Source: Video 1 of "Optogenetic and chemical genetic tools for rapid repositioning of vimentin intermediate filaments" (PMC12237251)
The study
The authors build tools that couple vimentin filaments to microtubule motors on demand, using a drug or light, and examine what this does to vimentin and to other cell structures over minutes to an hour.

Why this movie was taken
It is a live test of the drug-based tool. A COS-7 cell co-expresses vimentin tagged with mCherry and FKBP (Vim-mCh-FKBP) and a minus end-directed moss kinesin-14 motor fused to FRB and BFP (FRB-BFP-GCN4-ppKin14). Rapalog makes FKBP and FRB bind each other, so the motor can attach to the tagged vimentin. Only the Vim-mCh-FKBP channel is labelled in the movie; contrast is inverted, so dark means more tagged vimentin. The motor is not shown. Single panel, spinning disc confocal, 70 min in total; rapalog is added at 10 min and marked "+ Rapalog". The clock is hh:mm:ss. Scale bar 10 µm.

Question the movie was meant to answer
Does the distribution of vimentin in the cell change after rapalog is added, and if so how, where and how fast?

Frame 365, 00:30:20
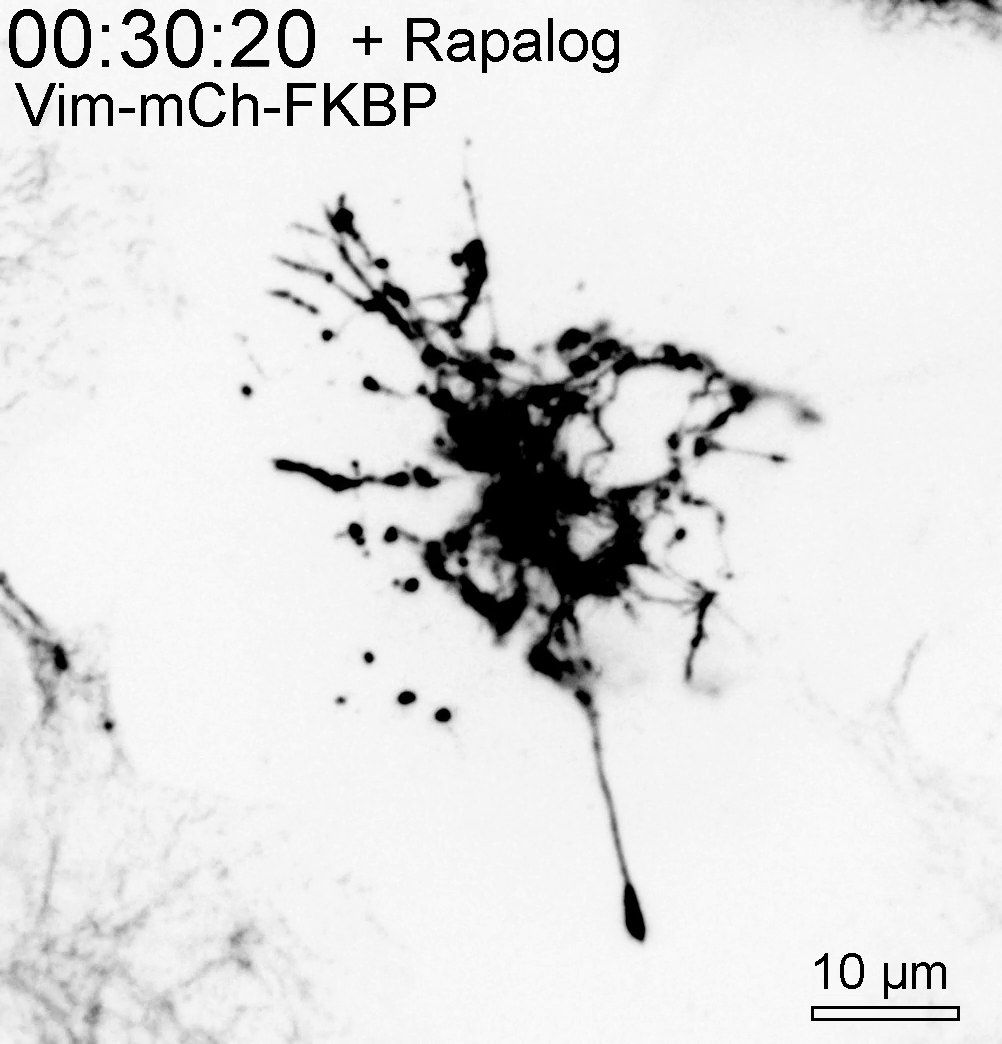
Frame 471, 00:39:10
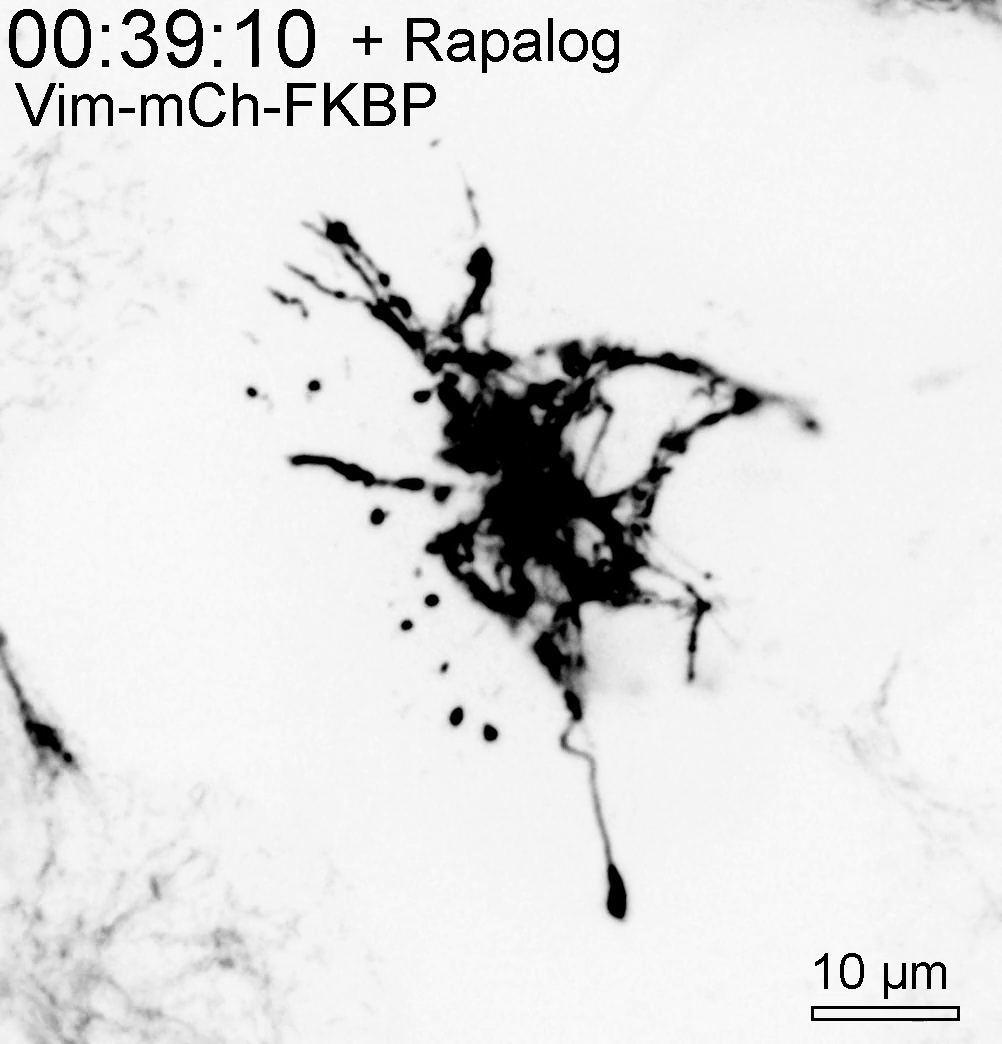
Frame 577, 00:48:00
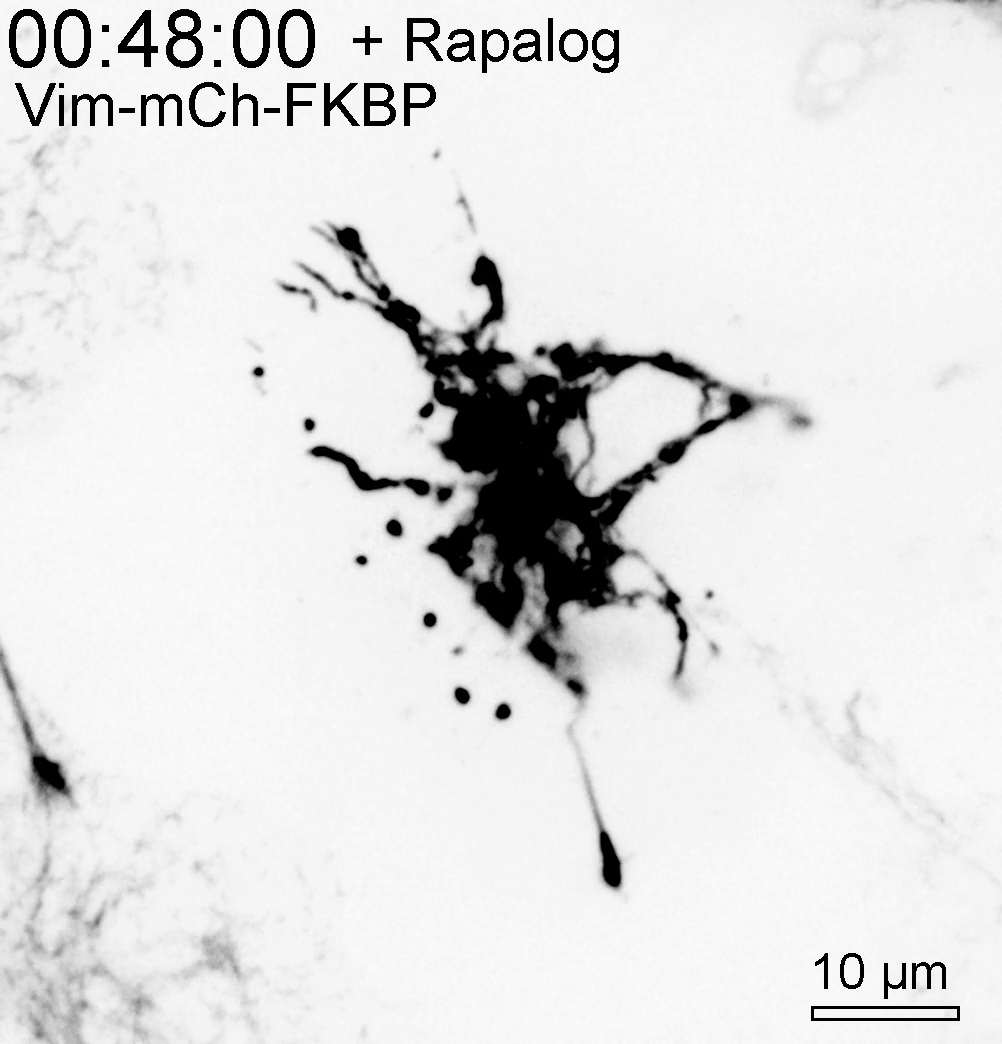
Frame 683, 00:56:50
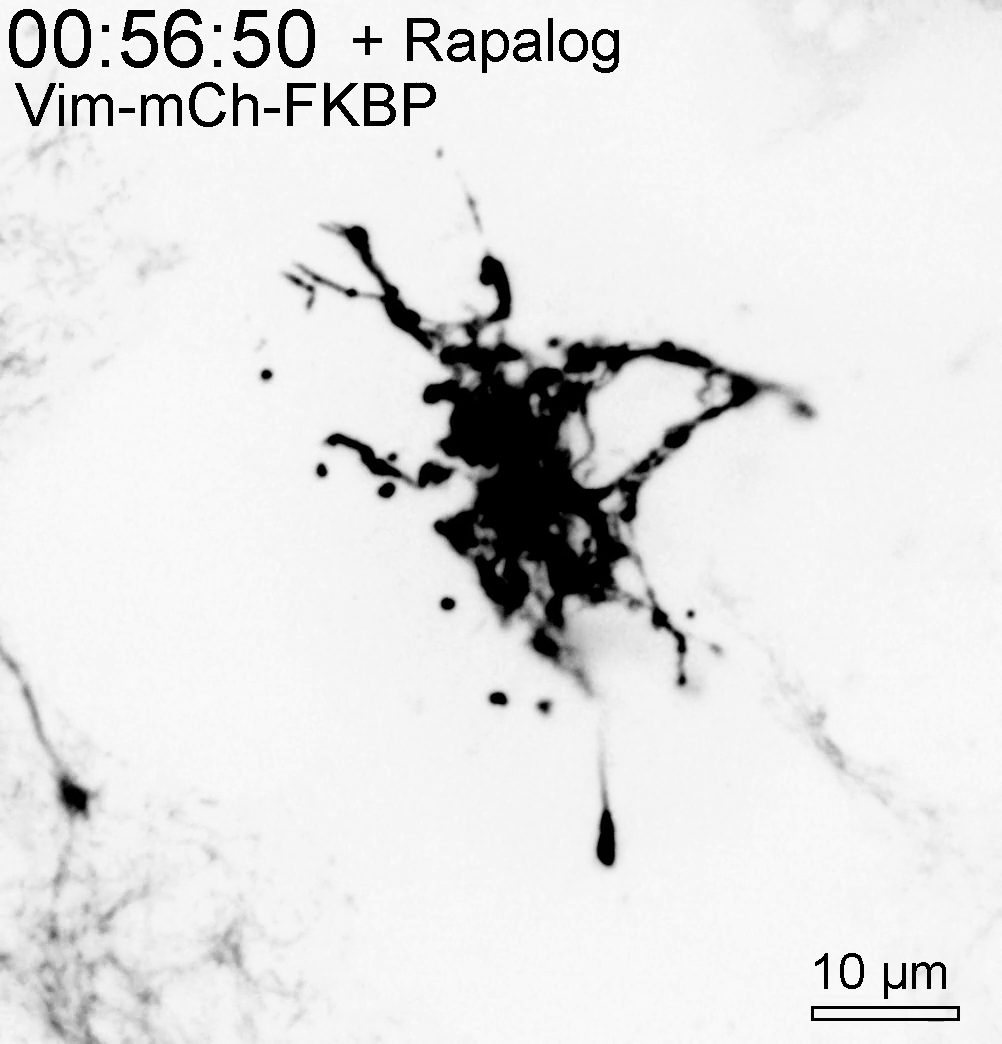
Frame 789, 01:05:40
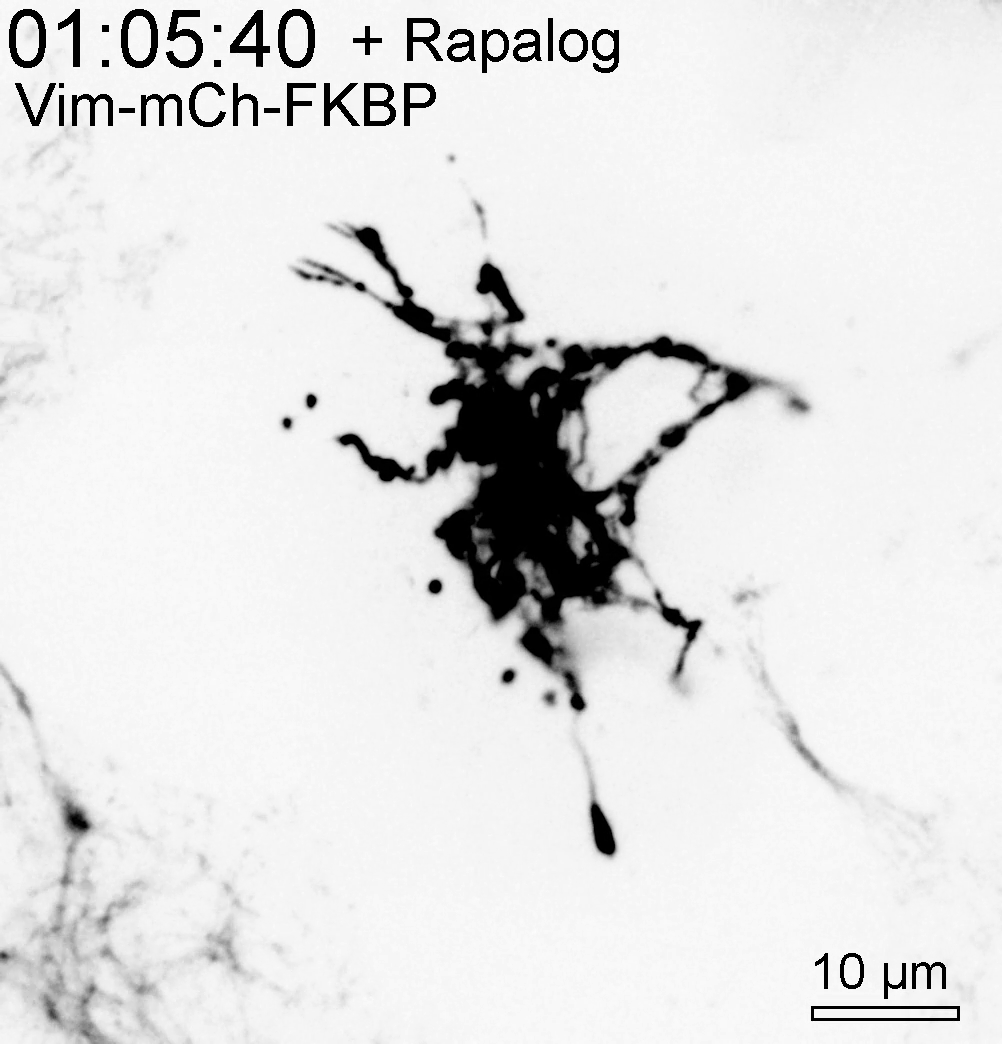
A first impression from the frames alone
A free vimentin knot parks for about half an hour, then starts moving as a second knot passes it. Seen: this isolated knot comes inward until about 28 min, then stays within roughly 1 µm of one place until about 60-62 min while other free knots travel several µm. It then moves again and keeps going to the end. The restart roughly coincides with a second knot coming up from the rod side and passing within about 2-3 µm. The notes say pieces stall because they are attached to strands, but this piece has no visible attachment. Inference: it may have lost its microtubule, been in balance between kinesin-14 and outward motors, or been held by an invisible tether. The passing knot, or a newly arrived microtubule, may have released it. Such stop-and-go over tens of minutes would mean track access, not only tethering, limits delivery.

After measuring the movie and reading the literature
Stray vimentin clump waits 36 minutes, then moves
In one cell, one detached vimentin clump near the edge jiggled in place for about 36 minutes, then travelled inward about half a minute after a second clump came within 3 µm, but this single event does not show that the second clump set it free.

What this movie cannot test comes first: neither microtubules nor motor are visible, there is one event in one cell, and no second movie of this tool exists. The cause of the pause and of its end is untested.

What is seen is solid. When a minus-end motor is clamped onto vimentin, most of the network is swept to the cell centre, but some pieces break free and round up into knots. One of 12 long-tracked knots hardly travels for half an hour. It is a single object from 20 to 70 min. From 26.0 to 62.5 min, 95% of its positions lie within 1 µm of one place; none of the other 11 stays longer than 14.3 min, though several were tracked only briefly, and with a 1.5-µm limit another reaches 24 min. Its mean squared displacement levels off, as for a confined particle. Then it moves inward at about 0.5 µm/min for nearly 5 µm while neighbouring cells stay put.

The reader's account needs correcting. The knot was not clearly moving inward before 28 min, and it was not alone: a dim filament piece lies about 1.7 µm away, at times joined to it, from about 31 to 57 min, and another lingers on its outer side. A small dim blob sits against it at 60.8-62.2 min and is gone just before it moves.

A second knot does come within 3 µm at 62.0 min and the parked knot leaves at about 62.5 min by eye; a break fit says 61.2 min, before that approach. Probably the same second knot stood 3.8-4.0 µm away at 43-47 min with no effect and was within 2.6 µm at 22-26 min. Of 16 approaches under 3 µm by other quiet knots, 4 were followed by a move, no more than the general rate. Near contact, under 2 µm, may differ slightly.

My best reading is local confinement at the cell edge, by weak links, by few usable microtubules, or both. Against a link to the dim piece: it left 5 min before release and its motion does not follow the knot's. The claim that track access limits delivery is possible but not shown.

In the plus-end motor movie 2 of 61 tracks stay over 36 min, one of them checked, so long parking is not special to this knot. In the passages and figures examined, the paper describes only the overall collapse. Pausing and confined vimentin filaments are known, as is waiting at microtubule ends for other cargo. What remains new is one unusually long case.

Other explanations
1. The passing knot releases it by contact, shared motors or a moved microtubule (about 10% causal). For: 3-µm crossing at 62.0 min, restart at about 62.5 min, 1 of 1 for this knot. Against: the break fit puts the restart at 61.2 min, before the crossing; centres never nearer than about 2 µm, no bridge seen before the restart; the pair was within 2.6 µm at 22-26 min as the stay began and 3.8-4.0 µm at 43-47 min without release. Among the other knots, of 16 approaches to under 3 µm by a knot that had moved under 0.8 µm in the previous 2 min, 4 were followed by over 1.2 µm in the next 2 min (counted; some are the two members of one pair); the general rate of such moves is 28-44% for neighbours 2-10 µm off. In favour: the 0-2 µm bin is 45% with median 1.13 µm (n = 84 overlapping samples), so an effect of near contact is not excluded.
2. Shared cause: a microtubule or local shift moves both knots (about 15%). For: both move in the same minutes; dim pieces leave the patch at 57-63 min. Against: not imaged; the two go different ways after 62.5 min.
3. Balanced pull between ppKin14 and endogenous plus-end motors (about 8%). For: jitter continues. Against: 11 other knots in the same cell do not balance this long; motor not shown.
4. Unrelated movements that coincide by chance in a crowded area (about 10%). For: proximity does not predict movement.
5. Drift, splicing or several knots in succession (under 2%): excluded by checks. A focus or contrast change occurs near 68-70 min (area 0.55 to 0.79 µm2), after the restart.

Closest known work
Nearest opened: PMC12989643 (passages; review): endogenous vimentin filaments show directed runs, intermittent pauses and locally confined motion, about 10% in directed motion at any time. Same: stop-and-go vimentin. Differs: filaments, endogenous motors. Left as new: one detached, motor-loaded knot with a 36-min stay, and the unproven timing with a neighbour.
Its reference list includes Alami et al. 2009 (PMC2943491, title only, not opened) on long-term pauses in neurofilament transport.
PMC7873188 (passages): cargo pauses at microtubule ends until it reaches a neighbouring microtubule. Same: track access limits delivery. Differs: synaptic vesicle precursors in worm axons.
PMC12937800 (abstract; opened, search terms not found): vesicle pauses are motor-engaged states. Differs in cargo.
PMC12127793 (abstract only): peripheral vimentin filaments more often laterally constrained, seconds scale.
Three searches for the older vimentin transport papers did not return them, so the literature check is incomplete.

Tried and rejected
Drift or splice as cause of pause or restart: rejected. Identity swap: rejected, continuous track and steady area. Proximity as a general trigger: not supported, 4 of 16 quiet approaches followed by a move; few knots and overlapping windows, so a small effect could be missed. Shared jitter between knot and dim pieces or other knots: none, though detection noise limits this and no known co-carried pair was available as a positive control. A fixed 250-px cut as a tether test: useless, since the knot alone exceeds it (median 277 px). view_frames gain hid faint strands; replaced by stretched montages. Not run: comparison of dim-piece residence elsewhere in the cell; pause test at matched track lengths; drift-corrected pause length.

